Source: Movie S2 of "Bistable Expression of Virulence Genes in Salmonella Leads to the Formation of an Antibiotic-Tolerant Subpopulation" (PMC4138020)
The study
The authors grow clonal Salmonella typhimurium in a microfluidic device and follow single cells by time-lapse microscopy, to relate expression of the ttss-1 virulence genes (type three secretion system 1) to what happens to cells given antibiotics.

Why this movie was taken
It is a control in which the same cells meet the same drug twice. The medium sequence is LB, spent LB (filtered used medium, which induces ttss-1), spent LB + 0.05 µg/ml ciprofloxacin, LB, LB + 0.05 µg/ml ciprofloxacin, then LB (the last frame is labelled LB); there is no spent LB before the second exposure. Cells are a flagella mutant carrying psicA-gfp; GFP reports sicA promoter activity, used as the readout of ttss-1. The frames look like phase contrast with GFP in green, but the overlay is not described. Six narrow dead-end channels are side by side (about 1 µm wide, 25 µm long), opening at one end into a trench with flowing medium; the closed end is presumably at the bottom. One frame every 5 min, 37 °C; printed clock (hh:mm:ss) 00:00:00 to 24:50:00, with the current medium. Scale bar 4 µm.

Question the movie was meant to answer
How do cells in each channel grow, divide and change in GFP through each medium, and how do they respond to the first and the second drug exposure?

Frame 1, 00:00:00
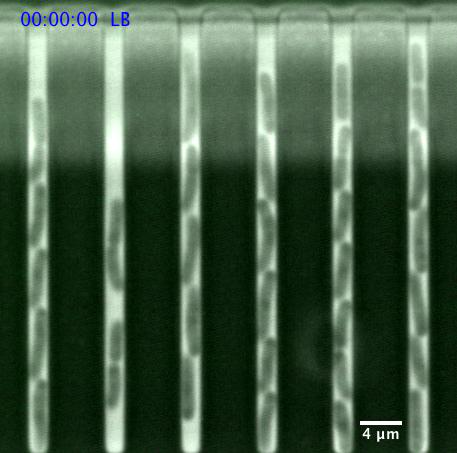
Clonal *Salmonella* live here in single file, each channel holding a small lineage: as cells elongate and divide, they should push relatives toward the trench, where flow carries them off, while the innermost cell tends to stay. Medium reaches them by diffusion from the trench. The reporter tracks the promoter of *sicA*, which encodes a ttss-1 chaperone. In other work, ttss-1 switches on in only some genetically identical cells, and those cells grow more slowly [PMC3145796]. Ciprofloxacin traps gyrase and topoisomerase IV on DNA, causing breaks that can trigger the SOS response, block division and produce filaments or death.

Spent LB before the first exposure should induce ttss-1; the second exposure comes after LB alone. If survivors' descendants succumb the second time, survival was probably a temporary physiological state rather than heritable resistance.

Now, in LB, the cells are regular rods without filaments, and several paired or constricted cells, notably in the second channel, suggest recent or ongoing division. That channel is sparsely filled; the others are nearly full. No cell stands out with GFP, consistent with low ttss-1 expression, although the bright fluid around the phase-dark cells could hide weak signal. Growth rate cannot be judged from one frame. Cell lengths in these notes are scaled to a 25 µm channel; the printed bar would make them all about 1.5 times longer.

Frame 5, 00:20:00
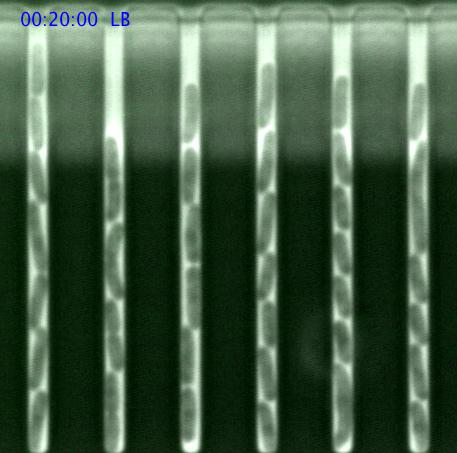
The cells are in fast growth in LB, and nutrients appear to reach even the innermost ones. The second channel shows this most clearly because it had room: its four cells nearly doubled in length over 20 minutes, a rough mass-doubling time of 25 minutes. They filled the gaps in both directions, down to the closed end, and two now have midcell constrictions, probably where FtsZ-driven septa are forming.

In the third channel, two long cells each divided between 10 and 15 minutes. Neighbours in the fourth to sixth channels also divided, and this growth pushed outer relatives from the fourth and fifth channels into the trench. Divisions are not synchronised: one cell in the sixth channel has reached nearly 7 µm without a clear septum while shorter cells lie below it, probably a delayed division, since no drug is present.

GFP shows no clear rise in any cell, so this is a fast-growing, apparently ttss-1-low baseline for the later media.

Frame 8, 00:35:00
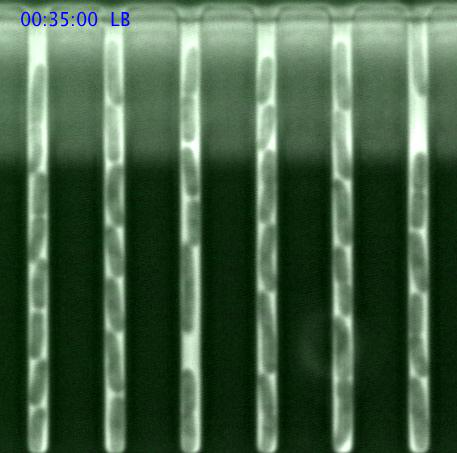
The lineages are in exponential growth and losing their outer members to the trench. The three innermost cells of the first channel divided into six, and their combined length rose about 1.6-fold in 15 minutes, again a doubling time near 25 minutes. The constrictions in the second channel matured into full divisions, giving eight cells by 25 to 30 minutes; the outermost was then expelled.

The undivided cell in the sixth channel split by 25 minutes, so its delay was ordinary variation in division timing rather than filamentation. The innermost cell of the fifth channel is now longer still, with a faint midcell constriction, probably another late septum.

Gaps opened in the third and sixth channels without visible lysis; probably outer cells slid toward the trench.

No cell shows a clear rise in sicA reporter signal, so fast growth still coincides with apparently low ttss-1 expression.

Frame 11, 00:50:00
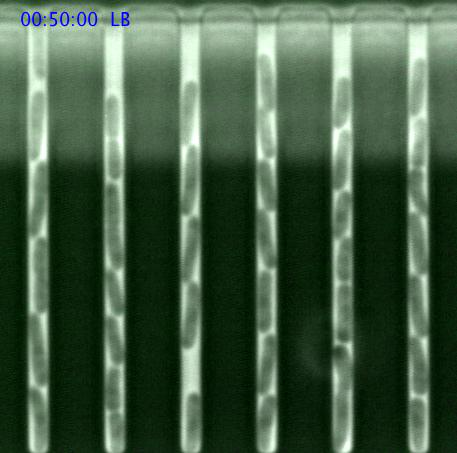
The cells remain in balanced exponential growth in LB, with elongation proceeding similarly across lineages while division timing varies. In the first channel, the six inner cells born before the previous frame all elongate without dividing. Their combined length rises about 1.5-fold, still a doubling time near 26 minutes, and their outer relatives are expelled, so this small clone remains loosely in step.

Elsewhere, the innermost cells divide at different times. The faint constriction in the fifth channel did become a septum: that cell split by 40 minutes, and its inner daughter is already about 6 µm long, probably because it was born large. The innermost cells of the second and sixth channels have also divided.

In the third channel, the innermost cell divided and its outer daughter apparently slid toward the trench, so the gap now separates the sisters. I see no lysis, which supports sliding as the source of gaps.

No cell shows a clear sicA reporter rise.

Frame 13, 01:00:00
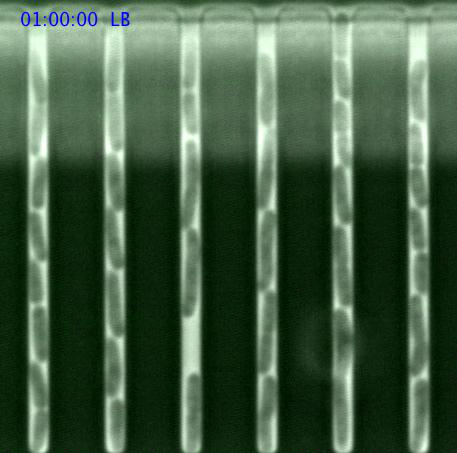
Exponential growth in LB continues, and the cells now complete the divisions that this growth sets up. In the first channel, the four innermost cells became eight: the outer two divided by 55 minutes and the inner two by 60. This clone is therefore still loosely in step, as expected for relatives born at similar times and reaching division size together. The innermost three families lengthened about 1.35-fold in 10 minutes, a doubling time of roughly 23 minutes, close to earlier estimates.

The four innermost cells of the second channel grew at a similar rate without dividing, so they differ in cell-cycle phase, not growth. In the fourth channel, the second cell from the closed end is constricting. The long innermost cell of the fifth channel appears to have divided, though an out-of-focus object obscures the site.

In the third channel, the outer sister slid nearly 2 µm farther toward the trench while both sisters remained intact, strengthening the sliding explanation. Still no clear sicA reporter rise.

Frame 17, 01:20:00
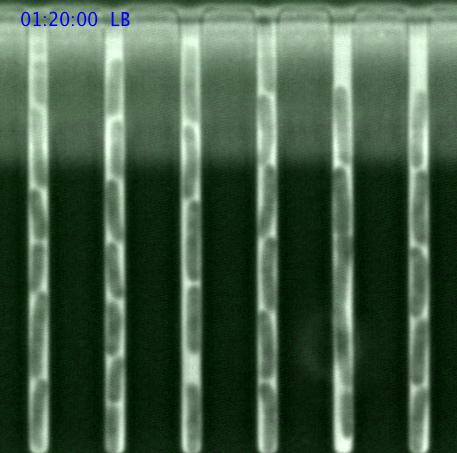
The cells are still growing exponentially in LB, and each lineage advanced most of a generation. Three families followed in both the first and second channels lengthened about 1.8-fold in 20 minutes, a doubling time near 23 minutes. The second channel's delayed cells caught up: its three innermost cells became six, dividing in order from outside inward. In the first channel only the third cell divided, so the clone's loose synchrony is fading. The innermost cells of the third, fourth and sixth channels also divided.

In the third channel, the new outer daughter crossed the gap to meet the cells beyond it, leaving space beside its sister. The fifth channel's innermost cell slid off the closed end, then apparently divided by 75 minutes. With a flagella mutant, this movement is probably passive, driven by fluid or loose confinement rather than swimming. Even the innermost position is therefore not fully secure.

No cell filaments, lyses or shows a clear sicA reporter rise.

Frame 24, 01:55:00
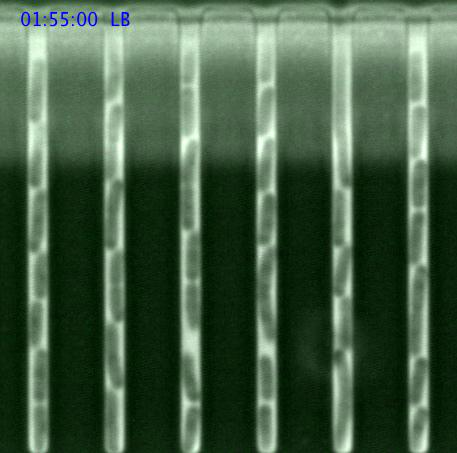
The cells pass through more than one further LB generation, and division keeps pace with growth. The innermost cells of the first, third and fourth channels divided at about 90 minutes, and the daughters kept at the closed end divided again by 115 minutes. This interval of about 25 minutes matches the mass-doubling time, as balanced growth requires. The second channel runs out of phase: its innermost cell divided once, near 100 minutes, and the two daughters are now mid-cycle.

In the third channel, the outer daughter again slid away from its intact sister, so the recurring gap reflects loose packing, not death.

The fifth channel's displaced innermost cell had returned to the closed end by 85 minutes, so its displacement was reversible. It then doubled to nearly 6 µm without a clear septum, probably another late division, although the blur there limits certainty.

No cell shows a clear sicA reporter rise or lysis.

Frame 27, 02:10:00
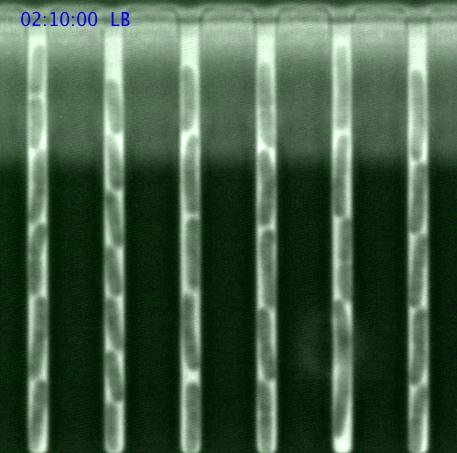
The cells continue balanced growth in LB, and division again alternates with elongation in each lineage. The four innermost cells of the first channel, all newly short last time, lengthened about 1.55-fold in 15 minutes without dividing, a doubling time near 24 minutes. The second channel, half a cycle out of phase, grew at almost the same rate: its three innermost cells became six, dividing from outside inward over 5 to 15 minutes, as in its previous round. That repeated order probably reflects inherited phase differences between relatives. The long third cells of the fourth and sixth channels each split by 120 minutes.

In the fifth channel, the innermost cell slid off the closed end again by 120 minutes, and the space beneath it has since narrowed. It now spans about 8 µm; blur at its middle prevents deciding whether it is one late-dividing cell or two daughters, but it is still elongating.

No cell lyses or shows a clear sicA reporter rise.

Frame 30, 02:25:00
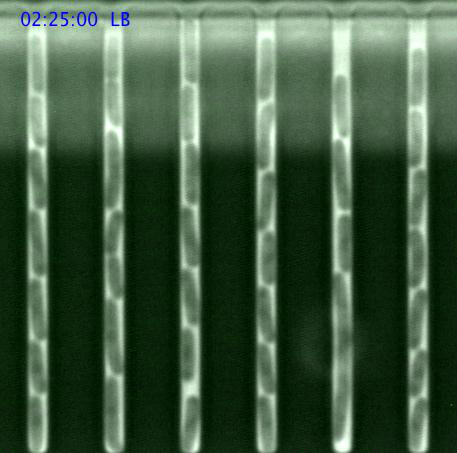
The cells complete another round of balanced growth in LB. In the first channel, the cells newborn at 115 minutes had all divided by 135, about one doubling time later. The innermost cells of the fourth and sixth channels also divided by 135, and all three clones then lengthened. Their inner families grew about 1.57-fold in 15 minutes (a doubling time near 23 minutes), as did the half-cycle-shifted second channel, where the third cell has already split before the two inside it.

In the third channel, the innermost cell divided by 140 minutes, and its outer daughter then crossed the gap to meet the cells beyond, another case of passive sliding.

The fifth channel's innermost body is the exception. Its span rose only about 1.2-fold, to nearly 10 µm, while the cells just outside it kept pace. It may be a slow, undivided cell or two daughters closing a hidden gap; blur prevents deciding. No cell lyses or shows a clear sicA reporter rise.

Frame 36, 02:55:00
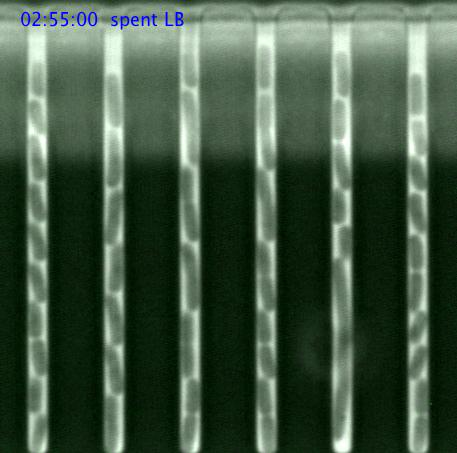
The cells have met spent LB, labelled from 02:30, and growth stops almost at once: from 02:30 to 02:45 cells in every channel lengthen by at most about 2% per 5 minutes, against 15% in LB. Elongation then restarts, reaching about 7% per 5 minutes by now, a doubling time near 50 minutes. A companion movie of the same study shows the same standstill after this switch, so it is a response to the medium. Depleted nutrients probably halt ribosome synthesis and elongation, perhaps through ppGpp, until cells have adjusted to the new medium.

Division continues meanwhile. The innermost cell of the second channel split by 02:35, in mid-standstill, and the three innermost cells of the first channel became six, each about 2 µm long; the newest pair in the second channel was about 2.6 µm in LB. Cells probably complete rounds of replication and septation begun earlier, so division outpaces growth and cells become smaller, a typical response to nutrient downshift.

The third channel's cells closed their gap; its innermost divided near the closed end. The fifth channel's ambiguous body extended merely 1.1-fold.

No clear sicA reporter rise yet: the growth slowdown precedes any detectable ttss-1 induction, plausibly because GFP needs time to accumulate.

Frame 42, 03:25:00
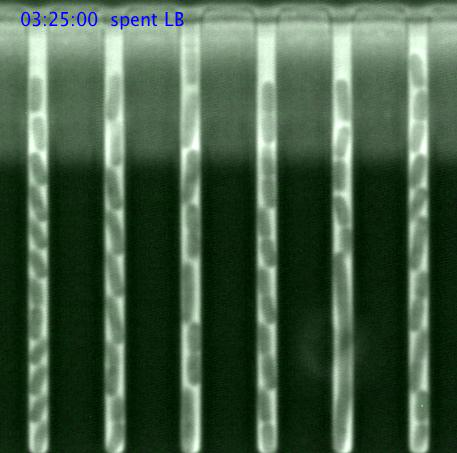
The cells are adjusting to spent LB: growth has resumed at a moderate rate, and they now divide at smaller size. After the near standstill that followed the switch, the two innermost families of the third channel lengthened about 1.75-fold in 30 minutes, and those of the fourth and sixth almost as much, a doubling time of roughly 35 to 40 minutes; the first channel is slower, nearer 45 to 50. The recovery shows that the spent medium still feeds growth, though more slowly than LB, so the earlier stall was probably a lag while metabolism adjusted rather than starvation.

In the second channel the innermost cell divided by about 03:05, and its inner daughter has just divided again. Its newborns, like the first channel's, are about 1.6 to 1.9 µm long, consistent with a smaller division size set by poorer medium.

The fifth channel's long body closed its gap at the blind end but lengthened only about 1.1-fold, while its immediate neighbours grew and divided. Food therefore reaches that depth, and the defect is probably its own.

No cell shows a clear sicA reporter rise after 55 minutes in spent LB.

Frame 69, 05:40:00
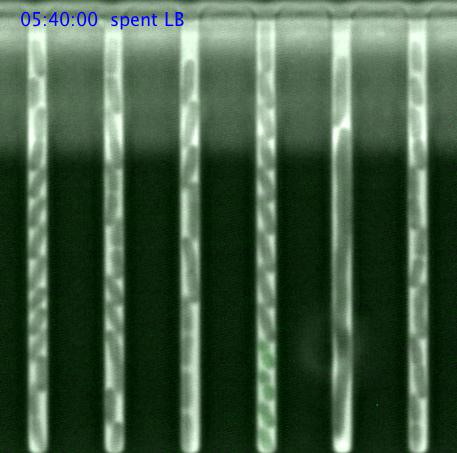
One lineage has now switched on ttss-1: *sicA*-reporter GFP emerges in about four innermost cells of the fourth channel from about 04:20 to 04:40, some two hours into spent LB, and fills about seven adjacent small cells by 05:40. The lit cells are contiguous, appeared almost together and then multiplied, so they may descend from one or a few cells that switched on and passed that state to their daughters. The other five channels received the same medium and show no clear signal, so depth alone cannot explain the switch. The expressing block lengthens about 1.6-fold in 45 minutes while its cells still divide. That suggests a doubling time near 70 minutes, against roughly 45 in the channels without signal, possibly the growth cost seen in other work [PMC3145796].

In the fifth channel, the abnormal body has become a filament. The stretch outside the blur is smooth and septum-free for at least 11 µm, and it displaced outer relatives. Both growth and division are impaired: its whole span rose from about 12 to 20 µm in 135 minutes, a doubling time above three hours, with no visible septum. No drug is present, so spontaneous DNA damage with SOS induction is one possibility.

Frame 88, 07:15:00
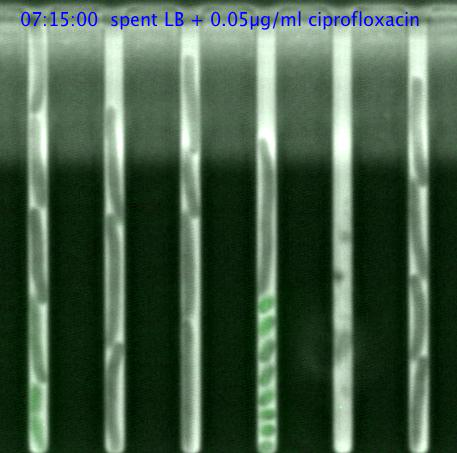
Ciprofloxacin, labelled from 05:45, has reached the cells, and the two expression states now respond differently. Cells without clear *sicA* reporter signal keep elongating but largely stop dividing: rods mostly 2 to 3 µm long are replaced by filaments of about 5 to 9 µm, pushing outer relatives into the trench. Trapped topoisomerases probably break DNA, and SOS-induced SulA blocks FtsZ.

The fourth channel's ttss-1-expressing cells brighten but stay near 1 µm. They number eight by 06:00 and none divides after that. For the first 50 minutes the block barely extends, while cells in the channels without signal lengthen 1.6- to 1.8-fold in 40 minutes; it then grows again, to about 1.3-fold overall. Slow growth may limit drug damage, but their survival is untested.

The first channel's two innermost cells switched on from about 06:20, with fainter signal in their outer neighbour. Induction therefore arises in a second lineage after the drug arrived, which may also contribute.

The fifth channel's filament, about 22 µm long, disappeared all at once between 07:10 and 07:15, leaving small round fragments: probably lysis of what was one cell. Having filamented before the drug, it may have been already damaged.

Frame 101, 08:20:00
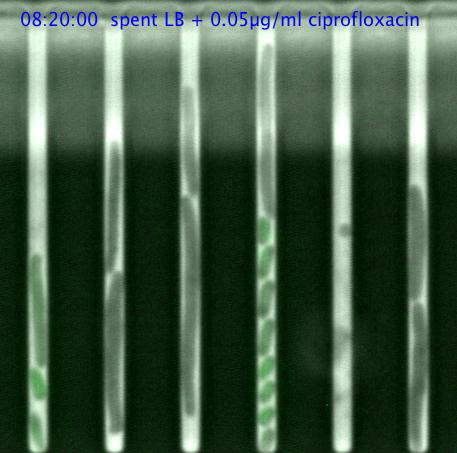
Ciprofloxacin keeps blocking division, and the lineages are now losing cells they do not replace. Without clear *sicA* reporter signal, the innermost cells of the second, third and sixth channels elongate 1.5- to 1.65-fold in 65 minutes. The third channel's reaches about 13 µm with no visible septum, consistent with sustained SOS arrest. Outer filaments vanish abruptly; in the first channel one disappears between 07:55 and 08:00, leaving grey material inside, so probably lysis. Losses in the second and sixth could be expulsion.

The fourth channel still holds eight ttss-1-expressing cells, and many have lengthened to 1.3–2 µm without dividing. Their block extends about 1.5-fold, partly through gaps, so after their pause they grow at nearly the same relative rate as the filaments while remaining far shorter. In the first channel, the third cell brightens while stretching from 5 to nearly 7 µm, so reporter expression alone does not prevent filamentation. Its two inner neighbours stay short and undivided.

The fifth channel shows only debris, with no regrowth, supporting lysis there.

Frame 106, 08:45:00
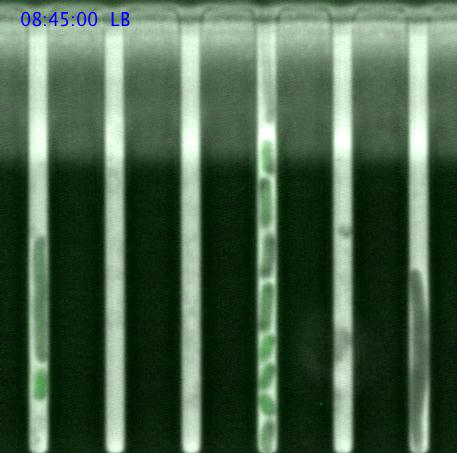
The cells left the drug for LB by 08:25, and their fates now separate. In the fourth channel, all eight ttss-1-expressing cells elongate without dividing, their summed length rising nearly 1.3-fold in 25 minutes, faster than under drug. The outer ones reach 2 to 3 µm and look dimmer, probably because growth dilutes GFP, perhaps with lower *sicA* promoter activity. They are alive, but not yet proven able to divide.

Removing the drug does not rescue everyone. In the first channel, the innermost *sicA*-positive cell becomes a pale remnant between 08:30 and 08:35 while its outer neighbours stay, so it lysed in place: expression does not guarantee survival. DNA damage can kill after ciprofloxacin has gone. The short neighbour barely grows; the filament gains about 10%.

Both filaments of the second channel vanish between 08:30 and 08:35, and both of the third between 08:40 and 08:45. Faint mottled material remains where the cells had lain, so at least the inner ones probably lysed, though outer ones may have been pushed out. In other work, SOS-induced lysis genes of the prophage Gifsy-1 speed killing of *Salmonella* by ciprofloxacin [PMC10433948], one candidate here. The sixth channel loses its outer filament by 08:25, while its innermost still elongates, to about 11 µm, without dividing, so SOS arrest probably outlasts the drug.

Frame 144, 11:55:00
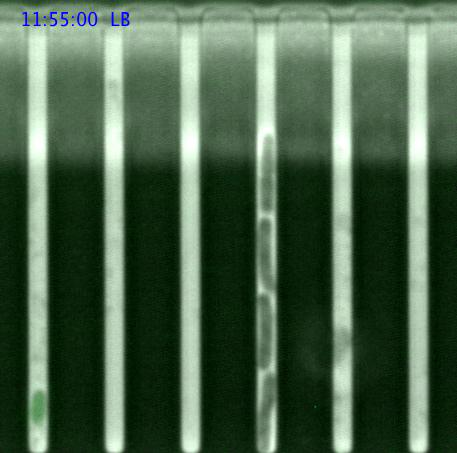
The surviving ttss-1 block has now recovered the ability to divide, and the fourth channel is repopulated. The third cell from the closed end divided first, by 09:30, and by about 10:00 its dim descendants were short rods near 1.7 µm. They were then pushed out by the innermost cell, which elongated before dividing: about 2 µm at 08:50, nearly 8 µm by 09:50. Between 10:00 and 10:05 it divided unequally, leaving a cell of about 3.3 µm inside a filament of about 8.6 µm. The inner part divided by 10:25 and made four regular rods by 10:50; the filament, which shed another piece, left by 10:40, probably expelled. After 09:15 mass doubled about every 25 minutes, the original LB rate, suggesting that DNA repair let SOS subside and septation restart. In other work, *E. coli* fluoroquinolone persisters also filament before septating [PMC6414640].

The regrown cells show no clear *sicA* reporter signal, as expected from dilution with little new expression. The bright second cell swelled to nearly round, barely grew and was pushed out by 10:30, so recovery differed even within this block.

In the first channel, the filament lengthened to about 11 µm, then by 10:00 collapsed into a dense body half as long that filled the channel width; by 10:05 only faint residue remained, so its envelope probably failed and it lysed. The short *sicA*-positive cell stays intact at about 2 µm without dividing, perhaps dormant or irreparably damaged. The sixth channel's filament is gone by 08:50, leaving faint residue, probably lysis.

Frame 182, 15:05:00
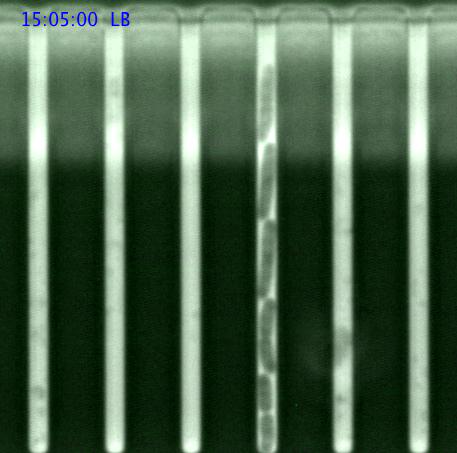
The lineage in the fourth channel has returned to ordinary LB growth, while the last non-growing *sicA*-positive cell is lost. The regrown cells repeatedly shift between short and long rods (about 2 to 4.5 µm), keep the channel nearly full and show no filaments. They double about every 23 minutes, as fast as before any drug. The innermost has just split into two cells of about 2.2 µm, so septation works normally and any SOS arrest has probably ended. These descendants still show no clear *sicA* reporter signal, making them a fast-growing, apparently ttss-1-low population.

In the first channel, the *sicA*-positive cell kept its GFP and its length of about 2 µm until about 13:15, consistent with little growth to dilute the protein. Its signal dipped at 13:20 and was gone at 13:25, leaving a faint grey remnant, so it probably lysed abruptly, about five hours after the drug, favouring irreparable damage over dormancy. The other channels show no regrowth, leaving one lineage to meet the second exposure.

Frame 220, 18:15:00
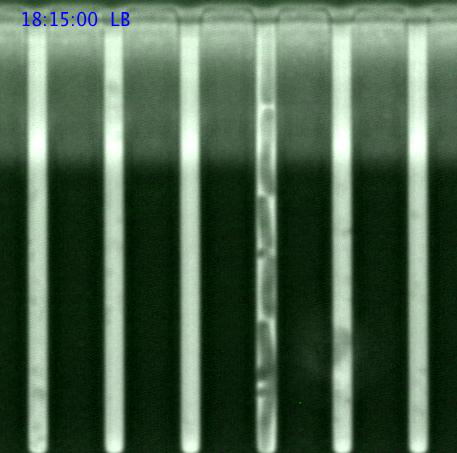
The surviving fourth-channel lineage keeps cycling in LB, with division balancing growth. It held about eight rods near 2.5 µm at 15:35, longer ones by 16:10, about eight short rods again by 17:10, and now about six of roughly 3 to 5 µm. Similar lengths among neighbours probably reflect recent common descent, which leaves them loosely in step. There are no filaments, so lingering SOS arrest is unlikely. After hours without spent LB, no cell shows a clear *sicA* reporter rise.

A small phase-dark body appeared beside the innermost cell by 16:40, when that cell sat off the closed end. By 17:45 there were at least two, with cell material on the closed-end side, and they now lie between rods farther out, consistent with growth pushing them toward the trench. They could be minicells from misplaced polar septa or trapped debris; their neighbours remain intact, so I do not read them as lysis. The other channels show no regrowth, leaving this lineage alone to face the second exposure.

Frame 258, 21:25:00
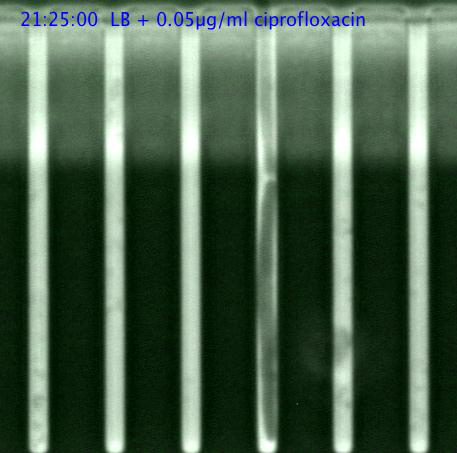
Ciprofloxacin, labelled from 19:30, has reached the surviving lineage again, and this time its cells respond as the *sicA*-low cells did before: they keep growing but stop dividing. In LB the fourth channel still carried normal cycling, with short rods of about 2 µm mixed with longer ones at 19:20. At 19:50, under drug, about four cells remained, each near 5 µm. The inner two then divided by 19:55, probably finishing septa already under way, and no clear division follows. The innermost cell, about 3 µm at 19:55, reaches nearly 12 µm by 20:55 and about 16 µm now, without a clear septum, while outer relatives were pushed or slid toward the trench. It doubled about every 30 minutes in that first hour, much faster than filaments in spent LB with drug. Only two filaments remain.

Trapped gyrase probably drives SOS and blocks FtsZ again. No clear *sicA* reporter signal appears, and the ancestors' short, slow-growing state is absent. This argues against heritable protection from filamentation and fits a temporary tolerant state, although survival is undecided: I see no lysis yet. Before the drug, the large phase-dark body rode outward with the growing cells, and the smaller ones were gone by about 19:25.

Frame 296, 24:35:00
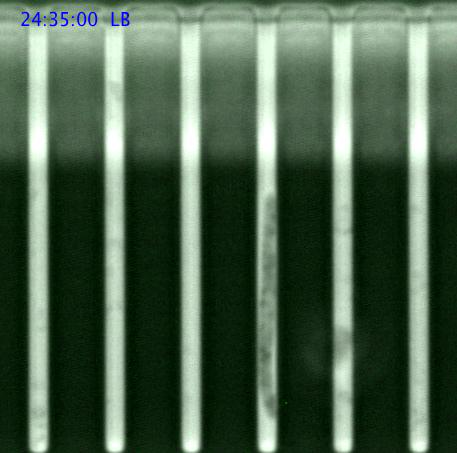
The lineage that survived the first exposure has now lost its last cells, apparently dying after the second. The outer filament left the fourth channel by 21:30, fate unseen. The remaining 16 µm filament stopped elongating at about the same time, still under drug, and by 21:45 a boundary appeared about 3.5 µm from its outer end.

LB, back by 22:10, did not restart growth. The total span stayed near 16 µm, while from about 23:05 a small cap separated at the inner end and the outer boundary widened, suggesting cytoplasm shrinking within a fixed envelope, perhaps helped by late septation. Between 23:40 and 23:45 both gaps vanished and the body turned paler, probably when the envelope failed; by 24:15 it had faded further and shortened, and it is now a mottled, ragged remnant of about 14 µm, probably a lysed cell losing its contents. DNA damage was probably beyond repair: after the first exposure, survivors were elongating within 25 minutes.

With no *sicA* reporter signal and no regrowth, this supports temporary tolerance rather than heritable resistance. However, this is one lineage, and rich LB itself may have increased killing, so ttss-1's contribution cannot be separated from that of slow growth.

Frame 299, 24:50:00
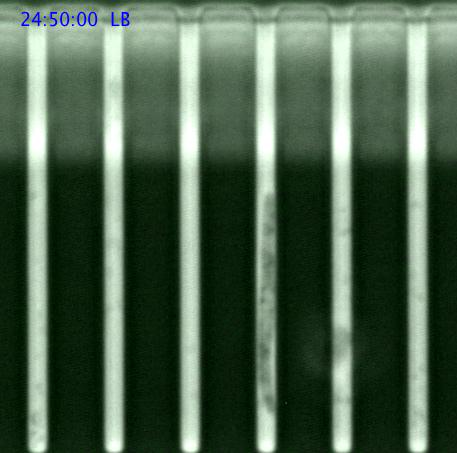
The last body of the surviving lineage shows no sign of life. After 2 hours 40 minutes back in LB, enough for about six doublings at the earlier rate, the ragged remnant in the fourth channel still spans about 14 µm, neither elongating nor dividing. Its mottled contrast and ends stay almost the same over 15 minutes, so little further breakdown is visible. This fits a dead envelope holding residual cell material better than a filament slowly repairing its DNA, although phase contrast alone cannot prove death.

No *sicA* reporter signal appears, and no cell regrows in the other channels. Descendants of a *sicA*-positive block that outlasted the first exposure therefore left no visible survivor after the second, as expected if protection was a temporary physiological state. The limits remain: one lineage, outer filaments whose fates were unseen, and a second exposure in richer medium.

